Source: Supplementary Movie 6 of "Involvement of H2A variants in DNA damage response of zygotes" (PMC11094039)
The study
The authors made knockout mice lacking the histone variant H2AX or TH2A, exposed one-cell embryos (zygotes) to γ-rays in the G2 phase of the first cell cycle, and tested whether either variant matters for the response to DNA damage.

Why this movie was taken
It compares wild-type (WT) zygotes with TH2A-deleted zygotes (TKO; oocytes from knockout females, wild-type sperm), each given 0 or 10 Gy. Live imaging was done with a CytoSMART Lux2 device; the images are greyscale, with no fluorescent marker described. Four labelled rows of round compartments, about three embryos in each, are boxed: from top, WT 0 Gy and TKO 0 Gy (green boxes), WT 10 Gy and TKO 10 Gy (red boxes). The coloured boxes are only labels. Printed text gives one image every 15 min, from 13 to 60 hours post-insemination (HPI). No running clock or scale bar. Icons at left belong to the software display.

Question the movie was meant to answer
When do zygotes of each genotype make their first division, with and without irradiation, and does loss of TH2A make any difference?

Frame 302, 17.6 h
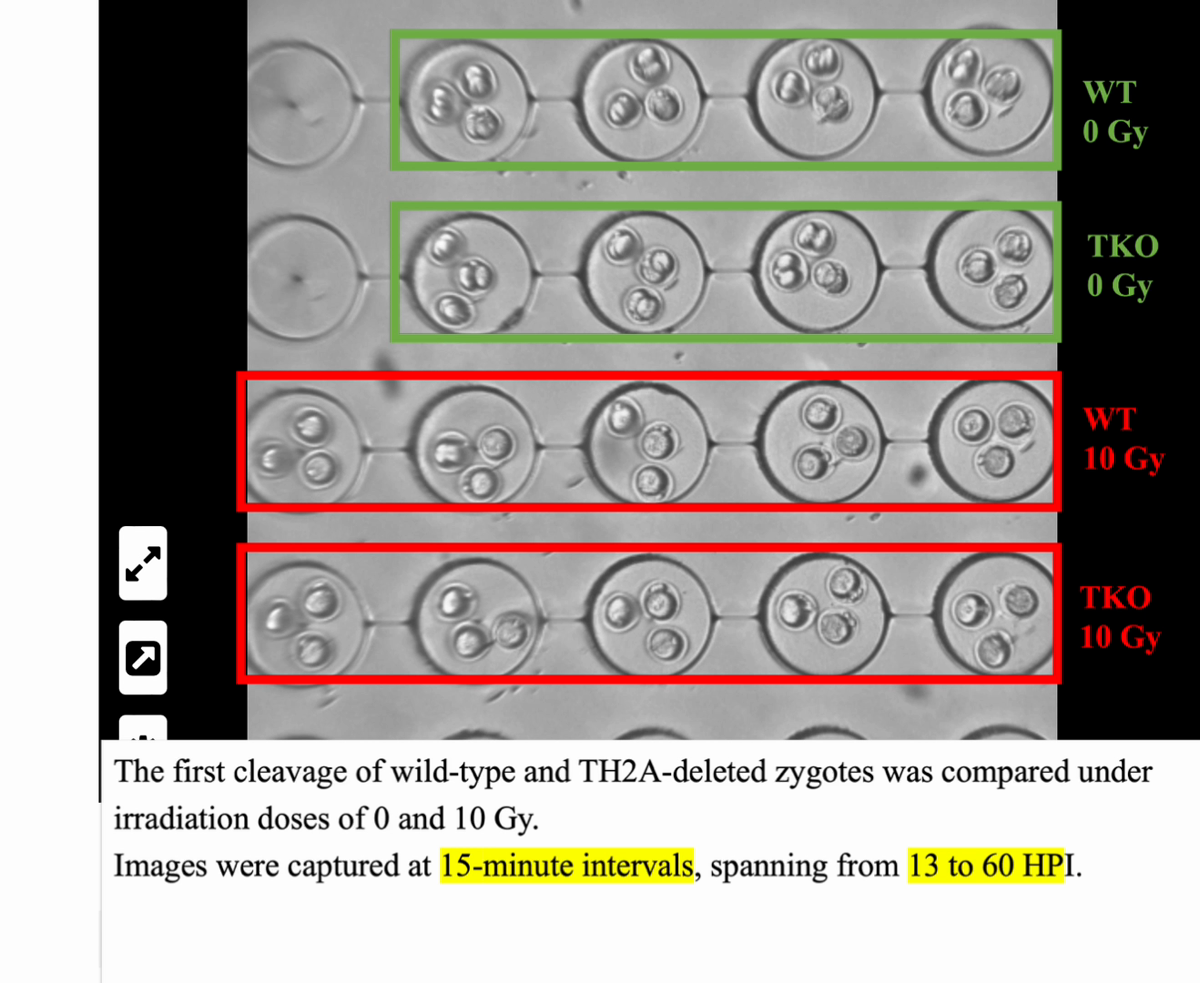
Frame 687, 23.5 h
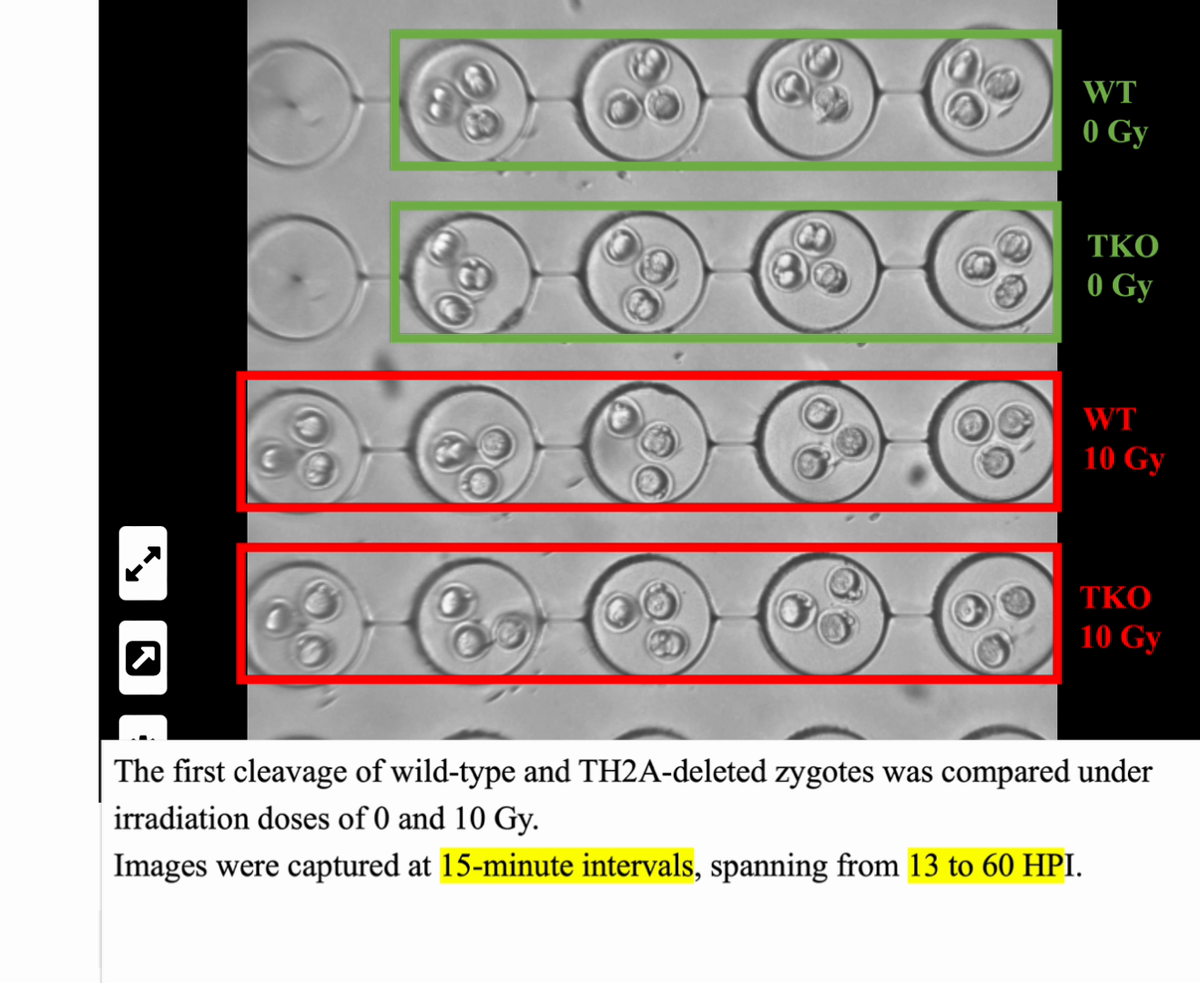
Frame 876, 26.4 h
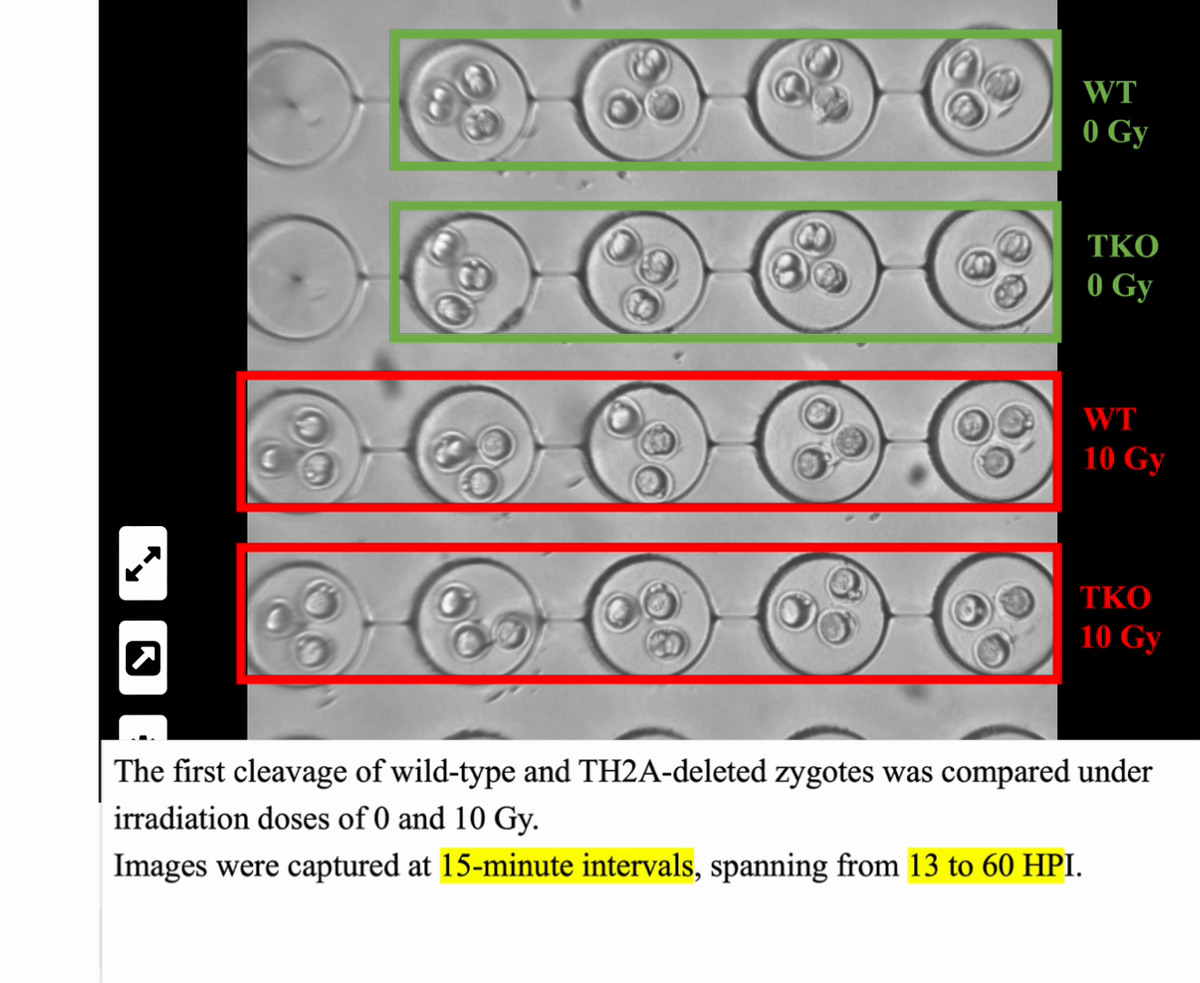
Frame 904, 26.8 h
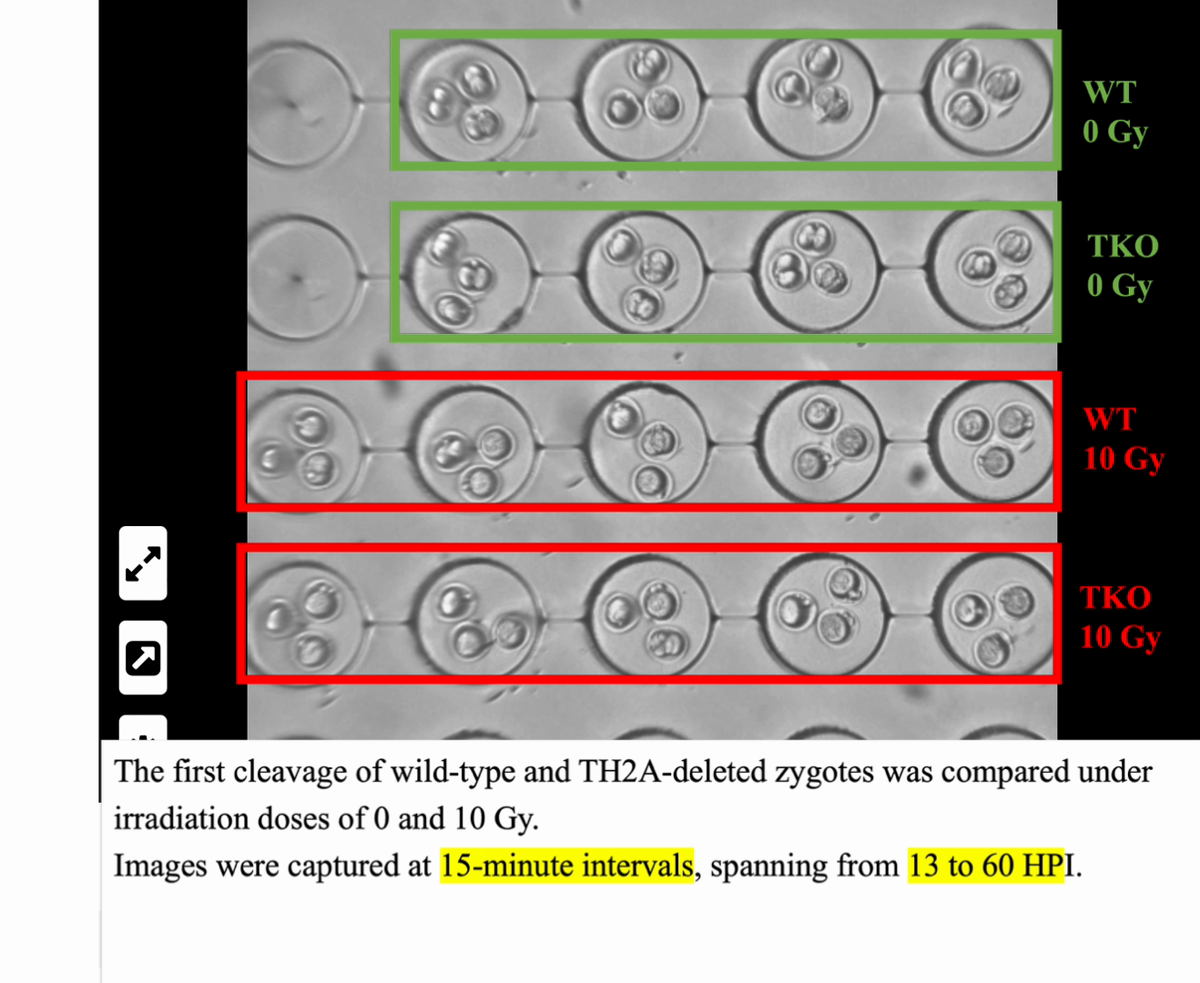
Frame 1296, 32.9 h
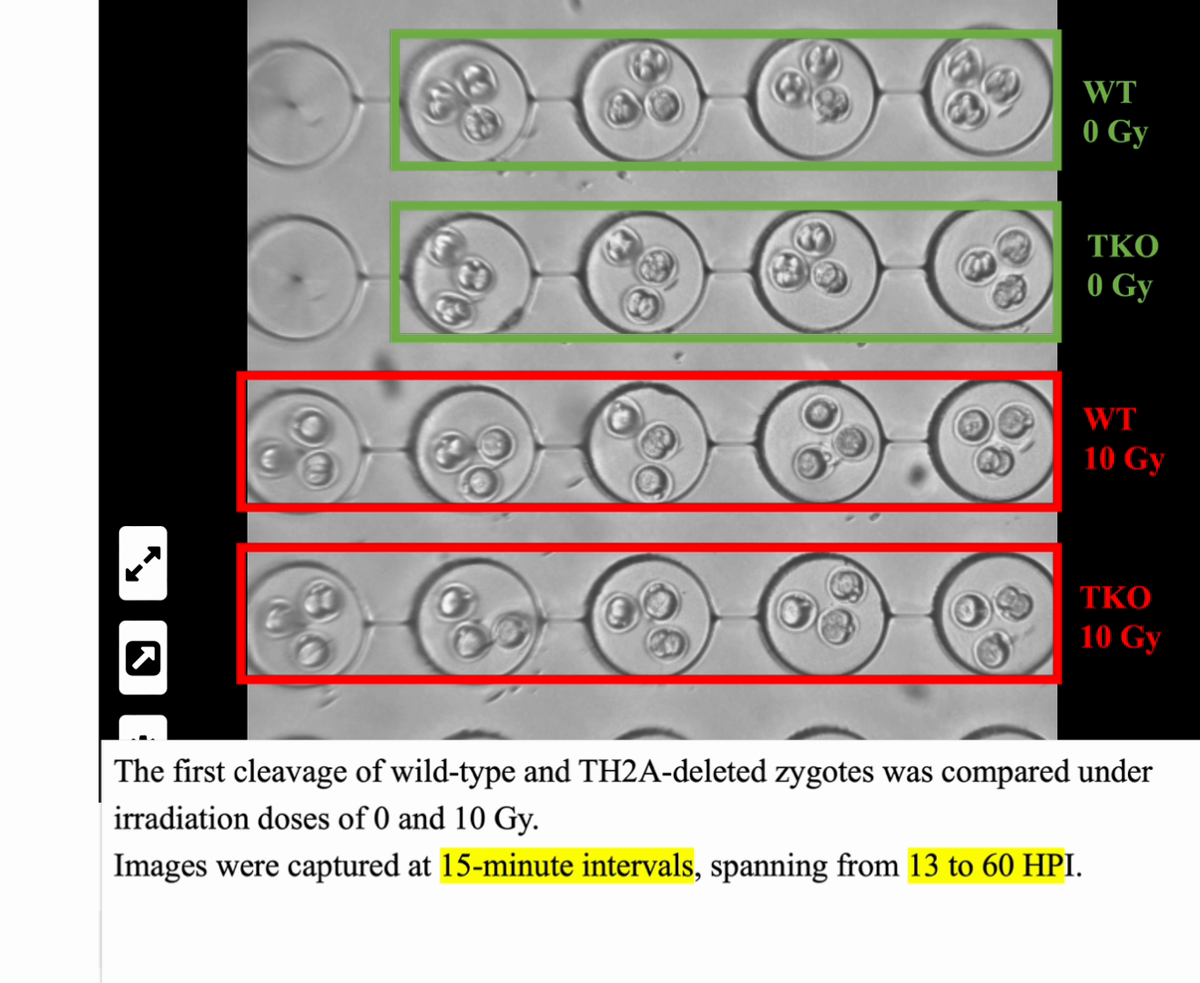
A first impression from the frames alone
Irradiated zygotes leave the block in two bursts about 11 h apart, the second overlapping the controls' second cleavage. Seen in frames: four of 30 irradiated cells cleave at 17.6-19.2 h, none for about 11 h, then about 22 between 30.5 and 36.8 h, while most controls make their second cleavage at about 31-34 h. A smooth distribution of repair times would be expected to leave some divisions in the gap. Inference: a zygote that misses its first mitotic window may wait for a later turn of a cytoplasmic or developmental clock that keeps running during the arrest. Plain alternative: two damage classes (few breaks or close to mitosis versus heavily damaged), with a similar repair time in the second class and the overlap with controls a coincidence. Both genotypes show the gap, so it does not seem to depend on maternal TH2A.

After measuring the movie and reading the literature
Irradiated mouse zygotes divide in two separate waves
After a large radiation dose, one-cell mouse embryos in three movies divided either within a few hours of the normal time or about ten hours or more later, with at most one or two of 105 scored embryos dividing in between; why they wait was not tested.

What opens the second wave was not tested and cannot be from these movies: irradiation time was not varied and there is no nuclear marker. What can be said is when the zygotes divide.

Mouse zygotes given 10 Gy in G2 leave the arrest in two groups. Across three movies, 1 of 105 scored embryos made its first cleavage between 22.5 and 29.5 h; about nine further embryos in Movie 1 could not be scored, one of which may fall in the gap. In the main movie 4 of 30 cleave at 17.8-19.4 h, none for 11 h, 19 at about 30.5-36.5 h and 7 in a tail up to about 47 h. The first reader was right about bursts and gap, slightly high on the second burst, and missed the tail.

Recording does not make the gap: source images advance at a constant rate, and unirradiated rows divide when expected. One smooth distribution rarely gives such gaps (p 0.0052 or less per row), but in the main TKO row the early group is one embryo and BIC does not favour two components. Motion falls in the gap without vanishing.

The tie to the controls' second division is loose. Late TKO zygotes do not differ from it (33.1 v 31.9 h, p=0.48); late WT zygotes follow it by nearly 4 h (35.4 v 31.7 h, p=0.0002). In the H2AX movie the knockout controls' second cleavage and the late wave are both later, but by about 2 and 6 h, with six late embryos. This speaks against a strict clock.

Some zygotes furrow early, round up again and divide at 35-40 h: 3 of 35 in Movie 1 and 2 of 40 in Movie 5, none of 30 seen in the main movie. For them the late division is a second attempt.

The paper already plots the two waves. Figs. 1A and 3B show a flat step from about 23 to 29 h, while the text read speaks of delay and of a shorter arrest without H2AX. Images of Figs. 2 and 4-7 and the supplementary PDFs were not opened. In Fig. 3B, knockout of H2AX raises the share that escapes early, while those held are not released sooner. That reading is inference; the early share does not differ significantly within Movie 5 (14 of 20 v 9 of 20, p=0.20).

Judgement: real, repeated in 2 of 2 testable movies, already in the source figures. A checkpoint decision with a later permissive period is the best guess; two damage classes remain a strong rival. Deciding test: staggered irradiation, a nuclear marker and a transcription block.

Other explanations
1. Two damage classes, or closeness to mitosis at irradiation, with a slow-repair class (about 33%). For: needs no clock; both waves spread over 4-6 h and have a tail. Against: does not by itself predict an empty 7-17 h interval, nor a later late group in XKO. The test, a repair marker per embryo, cannot be run here.

2. The late wave is a second mitosis after a failed first one (about 17% for part of it, under 5% for all). Seen in Movie 1: A4b and B4d furrow at 17.5-18.5 h, become round by about 24 h and divide at about 37 h, B4d into several cells; A3b is similar. In Movie 5: X3c furrows at 18.5 h and divides at 40 h; W5a probably the same; X2b unclear. That is 3 of 35 and 2 of 40 embryos, a minimum because not all were viewed at fine steps. In the main movie, 0 of 30 seen on a 0.5 h grid over 16.5-22 h. Passage through mitosis without a furrow, or re-replication in G2, cannot be seen without a nuclear marker.

3. Recording artefact (under 2%): linear timing and same-movie controls speak against it.

4. Chance gap in one smooth distribution (under 3%): p 0.0052 or less in each row, and pooled curves with n=129 to 247 per group show the plateau.

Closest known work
NEAREST, opened: PMC11094039 (the source). Same: bimodal curve and plateau in WT, TKO and XKO. Left as new here: per-embryo comparison with the same-movie controls' second cleavage, the late tail counted, and five embryos that furrow early, regress and divide later.
Opened in passages: PMC3769350. Zygotes from peroxide-treated sperm arrest in G2/M with ATM/Chk1 activation; end of M 22.5 v 20 h. Same: zygotic G2 arrest. Differs: a mean delay, no second wave in the passages read.
Abstract openings only: PMC7505953, PMC5632912 (oxidative delay of first cleavage); PMC3576397 (sperm DNA damage delays paternal replication); PMC7608951 (arrested Drosophila embryos still activate zygotic genes).
Lead from memory, untested: older work on irradiated mouse one-cell embryos (BALB/c) with a very long G2 block, which I recall dividing near the controls' second mitosis. Search 35 did not return it. If right, the overlap is old. The source's reference 9 was not opened.

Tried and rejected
Playback pause or lost block as cause of the gap: rejected. Jumps at frames 247-301 as events: display shifts. Failed early cytokinesis as the whole cause: 0 of 30 in the main movie; seen in 3 of 35 and 2 of 40 elsewhere. Exact coincidence with the controls' second cleavage: rejected for main WT (p=0.0002), not for main TKO (p=0.48). WT v TKO late times: no difference (p=0.18). Early share: TKO 1/15 v WT 3/15 p=0.60; XKO 14/20 v WT 9/20 p=0.20; main WT 3/15 v Movie 1 WT 14/36 p=0.33, which still holds the double count (all). Not run: blind or second-reader scoring, a rerun of a check after removing the double count, per-embryo second-cleavage scores for the Movie 1 and Movie 5 controls.

